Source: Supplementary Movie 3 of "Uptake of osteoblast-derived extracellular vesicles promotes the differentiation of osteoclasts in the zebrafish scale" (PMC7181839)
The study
The authors cut scales of adult transgenic zebrafish to make a small fracture, then use live imaging, cell sorting and culture to study osteoclasts (bone-resorbing cells), osteoblasts (bone-forming cells) and how they communicate.

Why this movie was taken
It is part of the basic description of sorted cells. Cells with high trap:GFP were isolated by flow cytometry from fractured scales (apparently of trap:GFP; osterix:mCherry fish, 1 day after fracture), plated on a fibronectin-coated glass-bottom dish and filmed by confocal microscopy. Green is membrane-targeted GFP driven by the osteoclast gene trap; red is Lifeact-mCherry driven by the osteoblast gene osterix; blue is presumably the DNA dye Hoechst 33342. Single merged panel. The authors sort these cells by shape: type-1 is small and round with one nucleus (the cell at left); type-2 has protrusions and one or two nuclei (the cells at right, not all in view at first). Frames for cells were taken every 30 s; no clock or scale bar is visible in the frames supplied.

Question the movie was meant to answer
How do isolated trap:GFP-high cells of different shapes behave on the dish over time, and do they differ in motility?

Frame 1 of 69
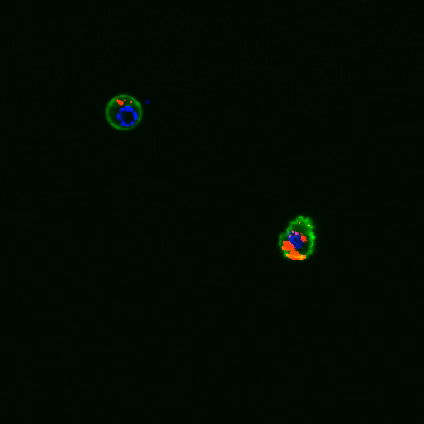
These are osteoclast-lineage cells sorted from fractured scales, now without bone, matrix or neighbours and with only fibronectin to grip. Osteoclasts arise from blood-derived monocyte/macrophage precursors that migrate to bone, fuse and resorb it using TRAP and other enzymes. On fibronectin, such cells normally bind through integrins and crawl by pushing actin-driven protrusions forward and retracting the rear. The experiment asks whether differences in shape among trap-high cells go with differences in motility.

The type-1 cell is rounded, with a smooth, even rim of membrane GFP around a single nucleus whose DNA dye is concentrated at the periphery, so it shows no sign of spreading or polarity. The type-2 cell has an elongated body and a scalloped, brighter membrane, consistent with ruffling, and one nucleus is evident in this plane.

Both cells contain osterix-driven Lifeact-mCherry: a few small clumps in the round cell, and much larger masses gathered toward one end of the type-2 cell. If these cells made Lifeact themselves, it should mark their cortical actin; discrete internal lumps instead suggest engulfed osteoblast material, perhaps vesicles or debris. That inference is limited because the display cuts off weak Lifeact, so a faint cortical signal would not show. A single frame cannot yet show which cell moves.

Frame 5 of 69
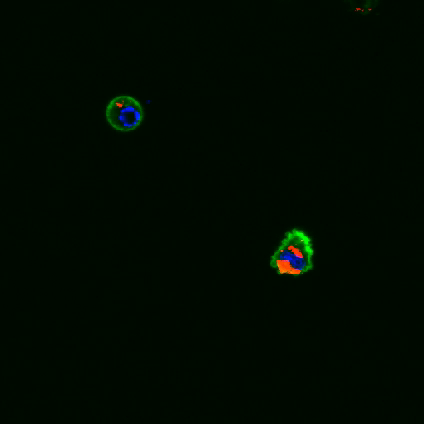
The type-2 cell is crawling while the type-1 cell stays put, the first sign of a motility difference. In two recorded steps, about one minute at 30 s per image, the type-2 cell advances by about a third of its length toward its Lifeact-rich end. The round cell barely shifts, so stage drift cannot account for this. The type-2 cell broadens at the front and tapers to a rear where membrane GFP is brightest and scalloped. This suggests polarised migration, with actin polymerisation probably pushing the front while myosin contraction gathers and folds membrane behind.

Its nucleus changes from compact to elongated and lobed, probably as the moving cytoplasm deforms it, although a changed focal plane or a second nucleus is possible. The Lifeact masses travel with the cell and regroup around the nucleus. Their blocky shape still fits engulfed material, but their position at the front means that the cell's own actin cannot be excluded.

The edge of a third cell, faintly GFP-positive with Lifeact specks, has entered view.

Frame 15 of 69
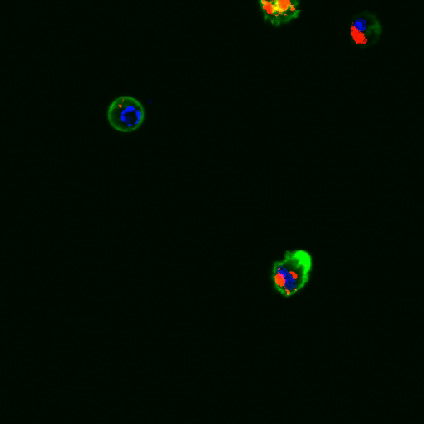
The type-2 cell keeps crawling in the same direction, apparently in cycles of protrusion and rear retraction. It first advances little while putting out a small side protrusion, then withdraws this, draws in its tail and moves on, covering just over a third of a cell length overall. Only four new images are recorded here, so the cycle takes about two minutes. Its scalloped rear collapses into a smooth, GFP-bright bulb, probably membrane gathered as myosin contracts and adhesions release.

A GFP-positive edge now extends ahead of the Lifeact masses, which sit beside the lobed nucleus. This weakens the idea that they are leading-edge actin and favours internal cargo.

The third cell has moved in, with one compact nucleus in this plane and Lifeact on its advancing side, followed by a fourth cell with bright GFP and large Lifeact masses. All three travel roughly the same way, so a shared cue or fluid flow is possible, although the type-2 cell's shape changes indicate active crawling. The type-1 cell remains round and in place.

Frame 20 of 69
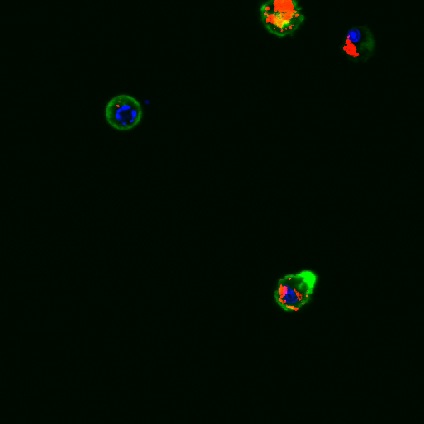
The type-2 cell keeps crawling the same way, now as a rounder body dragging a persistent, GFP-bright knob. It moves about a third of its length while the knob narrows at its base, resembling the uropod of migrating leukocytes, where actomyosin contraction gathers membrane. That mechanism is inferred here. Its nucleus looks more compact again, so the earlier lobing was probably reversible deformation or a change of focal plane.

The Lifeact masses break into smaller pieces around the nucleus, and a thin band appears along the leading margin, overlapping membrane GFP. Cargo pressed against the membrane could explain this, but it partly reopens the possibility of cortical actin that I had thought less likely.

The third and fourth cells also advance, the fourth smoothing its scalloped front. The type-1 cell stays round, shifting only slightly, much like the DNA-positive speck beside it. That small shift could be drift, and because the speck is not swept along with the moving cells, bulk flow becomes less likely, unless the speck is stuck down.

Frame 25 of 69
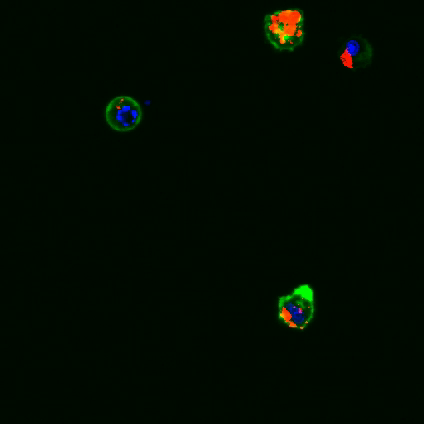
The type-2 cell is still crawling and has turned slightly. Its body advances by about a third of its length, while the GFP-bright knob swings round behind the new heading. A knob that realigns with travel supports a uropod-like rear, with contraction probably keeping membrane gathered there as the front pushes on.

The Lifeact band at its leading margin disappears midway, leaving a GFP-positive front that still advances, and patches later return beside a regrouped mass. This again favours shifting internal cargo over a stable actin-rich front. The nucleus lengthens and looks lobed once more, consistent with repeated deformation, although a second overlapping nucleus remains possible.

The third and fourth cells cover roughly similar distances in nearly the same direction. The fourth is now wholly visible, packed with Lifeact and with a scalloped, changing outline. It shows no DNA signal, so its nucleus is probably out of this plane or hidden by its cargo, and its nuclei cannot be counted. The third changes shape little, so it is the weakest evidence for active crawling; a shared cue or gentle flow remains possible. The type-1 cell stays round and almost stationary, so the motility difference persists.

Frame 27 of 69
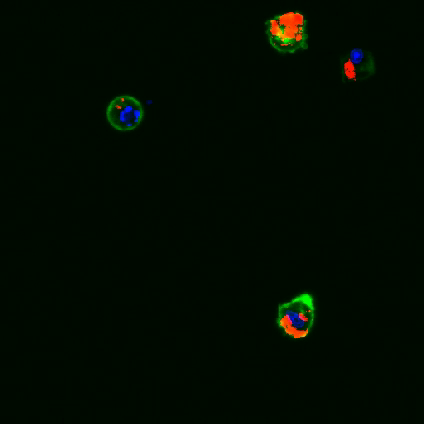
The type-2 cell has taken another crawling step in the same direction, with front and rear each advancing about a fifth of a cell length. One frame repeats, so all of this falls within a single step. The GFP-bright knob flattens into a broader, tapering rear, as if part of the gathered membrane is being drawn back into the body, though a focus change could also shrink it.

Lifeact now fills a thick crescent along the leading margin, where there were only patches. Its return to the advancing edge strengthens the case for the cell's own front actin, so my preference for cargo now looks too firm. Cargo carried forward by cytoplasmic flow remains possible, and the separate piece beside the lobed nucleus still fits it.

The third cell moves nearly half as far again as the type-2 cell, about a third of its own length, and becomes more angular, while the fourth advances much less and bulges on one side. These unequal steps argue against uniform flow. The type-1 cell stays round, its tiny shift matched by the neighbouring speck, which suggests drift.

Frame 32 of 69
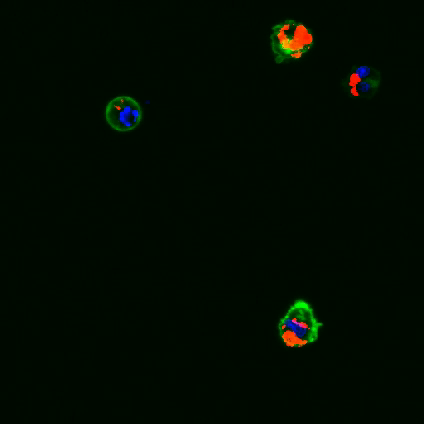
The third cell probably has two nuclei, although only one had been in view until now. A second, fainter rounded DNA body appears beside its Lifeact mass in a single step, while the first nucleus stays round and intact. That is too abrupt for division and shows no chromosome condensation; more likely a nucleus has rotated or moved into the focal plane. Two nuclei would fit osteoclast precursor fusion, although an engulfed nucleus is possible. This cell advances about half its length, roughly twice as far as the fourth.

The type-2 cell crawls about a fifth of its length, extends a small side spike and rounds its GFP-bright rear again. Its Lifeact crescent gathers back into a blocky mass at the front, behaving more like shifting cargo than a stable actin front, though its own actin is not excluded.

The fourth cell puts out a membrane knob, perhaps a bleb, at its advancing side, and an unlabelled space opens within its Lifeact mass. The type-1 cell remains round and merely drifts, but the gap inside its ring of DNA is filling in. Its chromatin may be condensing, or the nucleus may be rotating.

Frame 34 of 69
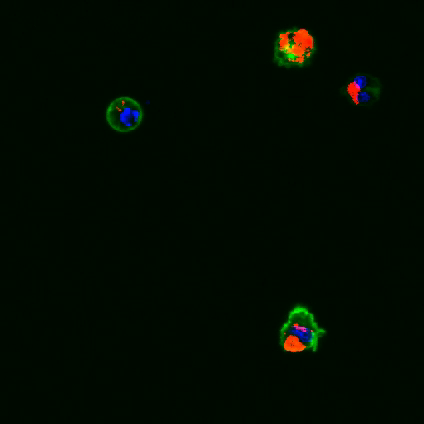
The second nucleus in the third cell now looks real. Its DNA signal is nearly as strong as the first nucleus's, and both keep their rounded outlines and spacing while moving together. This fits a binucleate cell whose second nucleus has come into focus, though fusion itself was not seen. The cell's two Lifeact lumps join along one flank, not the advancing side, which favours cargo over front actin here.

Only one new step is recorded, since one frame repeats. The type-2 cell advances about a tenth of its length, while the third and fourth move roughly a fifth. Its side spike lengthens and a second appears nearer the front, probably actin-supported membrane probing the substrate. The GFP-bright rear thins into a scalloped rim, and the forward Lifeact mass rounds up.

The fourth cell loses its knob, consistent with bleb retraction, and the space within its Lifeact mass narrows. The type-1 cell remains round, almost stationary and without protrusions.

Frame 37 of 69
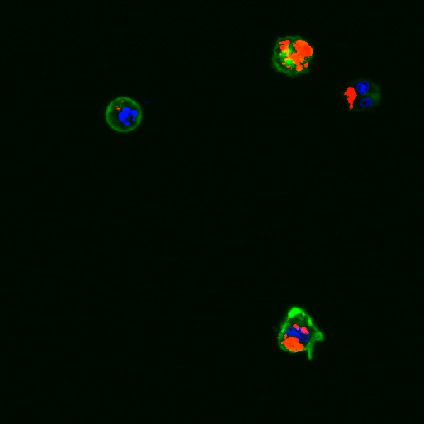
The type-2 cell has almost stopped advancing while it extends its side protrusions, so probing and body movement look partly uncoupled. Its front barely shifts, yet one spike now reaches past the leading margin and the other broadens at its base, probably as actin pushes membrane out to test new adhesions. Membrane GFP gathers again into a compact, bright rear cap, consistent with renewed contraction.

The fourth cell meanwhile moves about a fifth of its length and the third somewhat less. This reversal of the usual ranking further weakens uniform flow. In the fourth, the gap in the Lifeact mass reopens around internal GFP, perhaps membrane compartments between pieces of cargo.

The third cell's two nuclei now show distinct rims, strengthening the binucleate reading. Its Lifeact lump pulls clear of both and sits at the flank, so it is separate from the nuclei and still not at the advancing side.

The type-1 cell remains round and essentially in place.

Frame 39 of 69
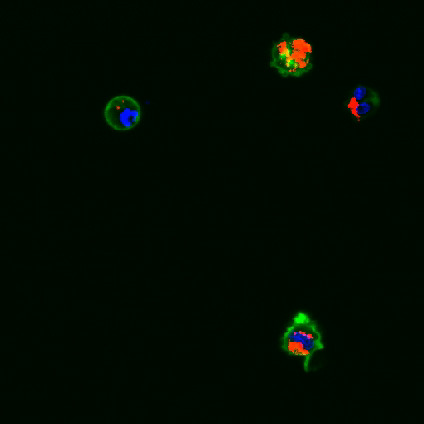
The type-2 cell has resumed slow crawling, and now favours one of its two protrusions. The forward spike lengthens well past the leading margin while the broader side protrusion shrinks to a point, as if the cell is probably stabilising actin in one probe and withdrawing the other. A very faint GFP veil beside the spike may be thin membrane spreading on the fibronectin. The body and rear each advance only about a tenth of a cell length, so probing still outpaces translocation. The rear cap narrows at its base into a knob again, consistent with renewed uropod-like contraction.

The third cell moves about a sixth of its length, its two nuclei shifting together. Its Lifeact lump moves farther than they do, now touching the forward nucleus and reaching toward the advancing side, so its earlier separation was temporary; mobile cargo still fits.

The fourth cell hardly travels but puts out several rounded knobs around its edge, probably blebs without a dominant front. The type-1 cell remains round and unprotruded, but its DNA has changed from a broken ring to a nearly solid, brighter mass. Its outline keeps the same diameter, so a whole-cell focus change is a poor explanation; chromatin condensation is more likely, with rotation of the nucleus still possible.

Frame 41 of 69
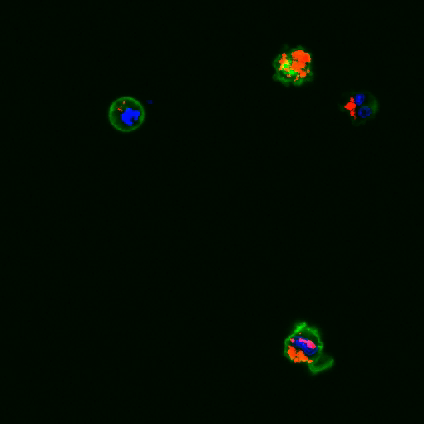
The type-2 cell has converted its favoured spike into a broad protrusion, and its body is slowly following. The spike opens into a loop edged with membrane GFP around a dim interior, reaching into the area of the earlier faint veil, so that veil was probably real thin membrane. It could be a spreading lamella or a ruffle cut in cross-section. The loop spreads mostly sideways, its tip gaining little ground along the cell's heading, while the body moves about a sixth of its length. This would fit a protrusion gripping the fibronectin, though the body has barely closed the distance. The rear knob shrinks and follows. No Lifeact is detectable in the new protrusion, which leans toward cargo over the cell's own front actin, although weak Lifeact would fall below the display.

The fourth cell resumes travel, covering about a quarter of its length while still knobbly. In the third, the Lifeact lump separates from the forward nucleus and moves toward the flank, where a faint membrane point appears. The type-1 cell remains round, shifting only slightly more than the neighbouring speck.

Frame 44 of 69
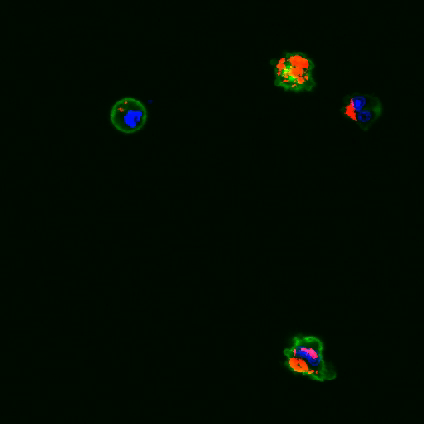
The type-2 cell is drawing its body toward the protrusion it made earlier, continuing an extend-then-follow sequence. The nucleus advances about a fifth of the cell's length and the rear about a quarter, while the protrusion's tip gains only about a tenth. The loop loses its narrow neck and merges with the cell front, as expected if adhesion holds it while the rear contracts. This supports a spreading lamella over a passing ruffle. The rear knob opens into a broad GFP rim, and a small new knob appears at the side, so rear membrane is being redistributed.

The larger Lifeact mass rounds into a smooth oval with a small unlabelled centre, while another patch stays over the curved nucleus. Both still fit engulfed material, perhaps in a compartment. Only specks lie near the protrusion's base.

The third and fourth cells each move about an eighth of their length. The third now tapers toward its advancing side, a modest sign of active shape change. The type-1 cell remains round, shifting slightly more than the neighbouring speck, so drift may not explain all of its tiny movement.

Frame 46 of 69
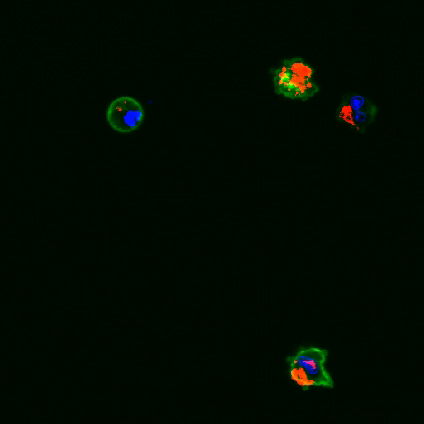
The type-2 cell keeps drawing its body forward by about a quarter of its length in this single new step (one frame repeats), but its protrusion no longer holds as a wide lamella. The pale loop collapses into a tapered point with brighter membrane GFP along its sides, probably as thin membrane retracts or folds. A small knob appears elsewhere on the leading margin, perhaps a bleb or new probe.

Its smooth Lifeact oval becomes notched and joins nearby specks, so a single stable compartment now looks less likely; clustered, rearranging cargo fits better.

The third cell shifts about an eighth of its length toward its Lifeact-bearing flank, nearly at right angles to the fourth, which covers about a sixth. These different headings argue further against uniform flow.

The type-1 cell's outline shifts about a tenth of its diameter while the speck and its own DNA stay put, leaving the nucleus against the rim. Drift cannot explain this; slight rolling or weak active movement could. It still forms no protrusions.

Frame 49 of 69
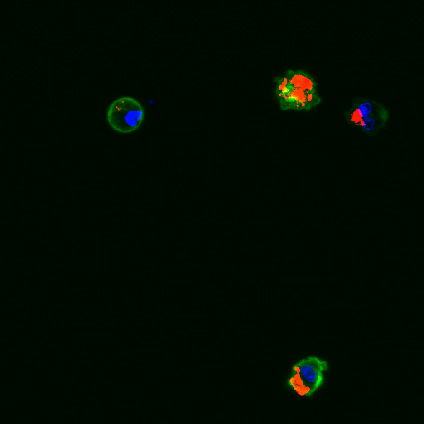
The type-2 cell has abandoned the protrusion it was following and rounded up while still crawling. Within the interval's only new step (two frames repeat), its tapered point disappears, leaving a smooth flank rich in membrane GFP, and its footprint on the dish shrinks by nearly a fifth. Probably its adhesions released and contraction drew the membrane in. The body and nucleus advance about a fifth of a cell length with the Lifeact-bearing margin in front, so the cell has switched its leading edge. The nucleus looks rounder again.

Lifeact lines that new leading margin, so cortical actin remains possible. In the third cell, though, Lifeact now trails: the cell reverses its sideways movement by about a quarter of its length, while the mass compacts and overlaps both nuclei. That again favours mobile cargo.

The fourth cell moves about a quarter of its length, keeping its knobbly edge. All three share a component of travel, so a common cue remains possible. The type-1 cell shifts only with the neighbouring speck, so its earlier independent movement did not continue.

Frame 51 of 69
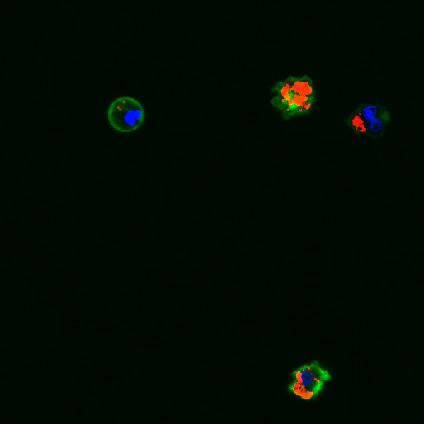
The type-2 cell is still crawling toward its Lifeact-bearing margin, but slowly, and is gathering membrane behind itself again. In the interval's only new step (one frame repeats), it advances about an eighth of its length. The small rear-side knob becomes a larger, GFP-bright point, consistent with renewed uropod-like contraction. Its Lifeact mass fragments and spreads to both sides of the nucleus. That spread looks more like rearranging cargo than a front actin band, although some remains at the leading margin. The nucleus appears smaller and dimmer, which a focus change could explain.

The fourth cell moves about a sixth of its length. Its rounded knobs are now largest on one advancing flank, while the opposite side flattens; this hints that blebbing is becoming polarised.

In the third cell, the two nuclei move closer together and away from the Lifeact mass, so their earlier overlap was temporary and does not support nuclear material in that mass.

The type-1 cell remains round and almost stationary. The neighbouring speck is no longer visible, so tiny shifts now lack that drift reference.

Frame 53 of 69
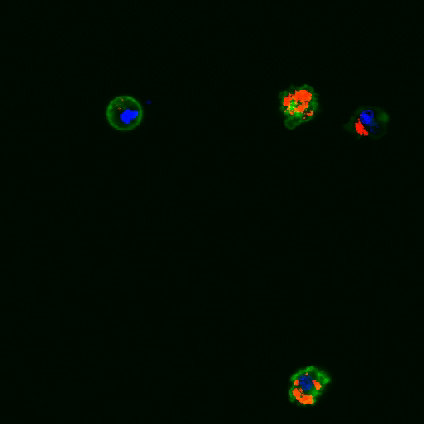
The fourth cell is still travelling, but it has moved its blebbing to a new part of its edge. Within the interval's only new step (one frame repeats), it advances about a quarter of its length. The knobs on one flank flatten and a single rounded lobe swells near its advancing end. Cortical contraction probably drives membrane out where the cortex is weakest, so the polarised flank I noted was short-lived.

The type-2 cell crawls about an eighth of its length and blunts its rear point, drawing gathered membrane back in. Its Lifeact separates into a forward mass and pieces on both sides of the nucleus, which fits dispersing cargo better than a continuous actin front.

The third cell barely moves, and its second nucleus fades while the first stays crisp. This is probably a focus change or nuclear rotation rather than loss.

The type-1 cell remains round. Its nucleus is a little smaller and draws away from the rim by more than the outline shifts, suggesting continued condensation, slight rolling or internal repositioning. The neighbouring speck reappears, so it had probably just left focus.

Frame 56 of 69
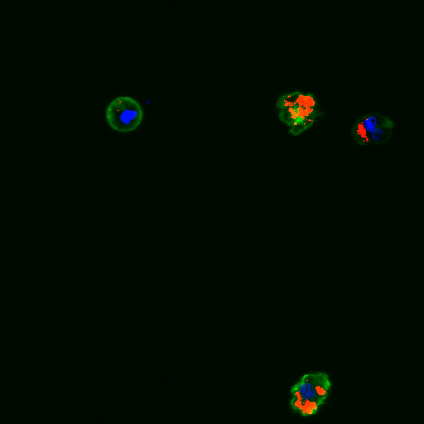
The third cell's second nucleus is back with a distinct rim, supporting my view that it had only left focus and that this osteoclast-lineage cell is binucleate. The cell also resumes travel in the interval's only new step (one frame repeats). Both nuclei shift by about a fifth of its length, while the faint flank point is drawn in and the Lifeact mass moves less, staying on that flank. The mass is therefore not tied to the nuclei or the advancing edge, as expected for mobile cargo.

The type-2 cell crawls about a fifth of its length, its front slightly outpacing its rear, so it lengthens. Its rear point dissolves into a broad GFP-edged lobe, probably as contraction there relaxes, while most Lifeact regroups at the front, where its own actin remains possible.

The fourth cell advances about a sixth, narrowing its leading lobe and swapping small knobs for broader ones along a flank that Lifeact has partly vacated. Blebbing again relocates without stopping travel.

The type-1 cell remains round and in place.

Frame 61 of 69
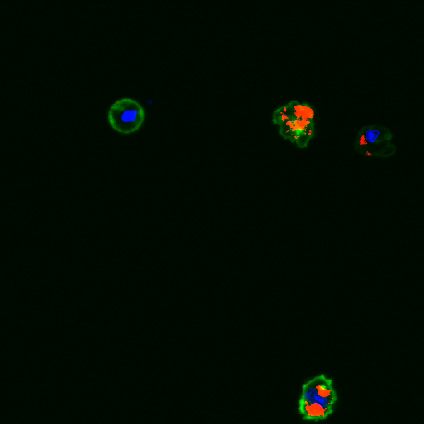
The type-2 cell is losing its clear front and rear while still creeping on. Over the two new steps recorded (the other frames repeat), it moves by about a seventh of its length after allowing for drift, and its rear lobe shrinks as it rounds up. Short, GFP-bright points now ring most of its edge, probably small ruffles or blebs formed without a dominant front. Lifeact separates into two compact masses on opposite sides of the DNA, which fits cargo better than front actin. The DNA again looks bilobed, so a second nucleus remains possible.

The third cell advances nearly a third of its length and forms a thin, rounded GFP-edged lobe beside a notch. Its second nucleus fades and its Lifeact mass stretches, then splits. The simultaneous dimming suggests partial loss of focus.

The fourth cell moves about a quarter, and this time its leading lobe persists, suggesting a steadier front. The type-1 cell stays round, shifting mostly with the speck, and its Lifeact specks have probably left focus. Its DNA is now a small solid mass whose overall outline covers roughly half the area of the original ring, although the cell has not shrunk; this strengthens the case for chromatin condensation.

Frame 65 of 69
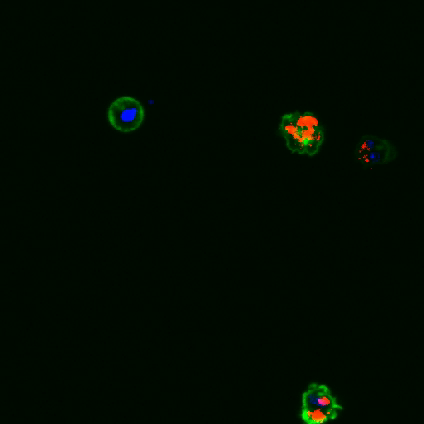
The type-2 cell keeps crawling on its previous heading despite its weakened polarity, advancing about a sixth of its length, nearly all in the second of two new steps (one frame repeats). It extends a GFP-edged spike from its flank, probably an actin-driven probe, while its front reaches the edge of the view. Its forward Lifeact mass becomes ragged and the other now overlaps the dimmer DNA; this could be cargo lying over the nucleus or cargo containing DNA, and one plane cannot separate these.

The fourth cell moves about a quarter. Its leading lobe lasts the first step, then merges into a broad scalloped front as a rear-side lobe withdraws, so the steadier front I suggested was short-lived.

The third cell advances about as far. Its second nucleus reappears, supporting two nuclei, while its Lifeact breaks into specks along the same flank; overall dimming suggests a focus change contributes.

The type-1 cell remains round, without protrusions or meaningful travel.

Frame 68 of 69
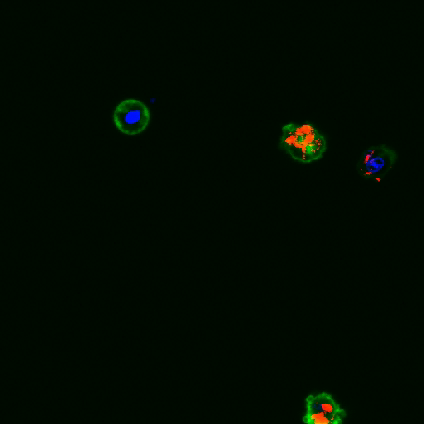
The three protrusive cells are still crawling on a shared heading, while the type-1 cell makes a small displacement of its own. Its outline shifts about a sixth of its diameter, more than the speck or its nucleus, so drift cannot explain all of it. Slight rolling or weak adhesion fits, since the cell stays round without protrusions.

The fourth cell advances about a fifth of its length, smoothing its scalloped front into an arc and keeping a GFP-rich knob behind. Its Lifeact lies mostly away from that front, which favours cargo.

The third cell moves over a quarter. Its forward nucleus sharpens into a large ring as the other fades beside Lifeact, probably a focus change. One Lifeact fragment lies just beyond its visible GFP edge, perhaps under unseen thin membrane or shed.

The type-2 cell's rear advances similarly as its front leaves view. Its spike blunts into a knob, and Lifeact now lies beside the faint DNA, so the earlier overlap was probably just overlay.

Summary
Osteoclast-lineage cells isolated on fibronectin either stay round and stationary or protrude and travel. The file repeats images in a regular pattern: its 69 frames hold 29 distinct images, so at 30 s per image it covers about 14 min.

The type-2 cell travels just over three cell lengths, about a quarter of a length per minute. At about 3–5 min (frames 15–25) it trails a GFP-bright, uropod-like knob, where actomyosin contraction probably gathers membrane. At about 6.5–8.5 min (frames 32–41) it slows and extends spikes, one of which opens into a broad protrusion. Its body partly follows until about 9.5 min; by 10 min it has abandoned that protrusion. It then becomes less clearly polarised but keeps moving.

Two other cells enter and travel nearly two and a half cell lengths from frame 27 to frame 68. The third probably has two nuclei; the fourth repeatedly relocates rounded knobs, probably blebs, and shows no clear nucleus in this plane. Their Lifeact masses split and regroup, mostly like internal cargo, although the cells' own actin is not excluded.

The type-1 cell stays round without visible protrusions and moves only a fraction of its diameter, while its DNA collapses from a ring to a small solid mass.

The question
The movie answers partly. In this field, the protrusive type-2 cells are motile and the round type-1 cell is essentially stationary. Frames 1, 27, 41, 51 and 68 show the difference in travel; frames 37–49 show the type-2 cell extending, partly following and replacing protrusions, the best evidence for active crawling. The moving cells' individual steps are uncorrelated, and the nearly stationary type-1 cell and speck rule out stage drift as the cause.

However, only one type-1 cell is present and its nucleus is changing, so its stillness may not be typical of its class. The moving cells also share a heading and net distance, so steady flow may contribute unless the speck and type-1 cell are simply stuck down. The movie cannot establish a population difference, explain its cause or show whether type-1 cells become type-2.

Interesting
1. Osteoblast-driven Lifeact forms shifting internal lumps in all four cells. Uptake of osteoblast material is the more likely reading: in a companion movie of a fractured scale, an osteoclast picks up and carries an osteoblast-derived particle. Endogenous expression remains possible, because the display hides weak Lifeact and a faint cortical signal would be lost. Mixing singly labelled donor cells, with lysosomal staining, z-stacks and osterix transcript measurements, could separate these.

2. The type-1 cell's DNA goes from a peripheral ring (frame 1) to a solid, brighter mass (by frame 39) and then shrinks until about frame 61, when its overall outline covers roughly half its original area; most of this takes about 7 min. The cell's diameter hardly changes. In cultured neurons, chromatin compaction precedes caspase-3 activation and nuclear shrinkage in apoptosis (PMC9359995), so the immobility might reflect dying rather than cell type. Confidence is moderate that the chromatin condenses and low that the cell is dying: the membrane stays smooth, and rotation or a plane shift could contribute. Annexin V, caspase reporters and z-stacks would test this.

3. From frame 22 to 68 the three moving cells cover almost the same net distance, about three type-1 diameters, on headings within about 7° of one another, even as protrusions and blebs change position. A chemical cue, substrate gradient or gentle flow could bias them. In the companion dish a type-2 cell also moves the same way across the field, by about three-quarters of its width with little change of outline, while a multinucleate type-3 cell stays put. The shared heading is clear; its cause is not. Inert beads, rotated dishes and controlled gradients would discriminate.

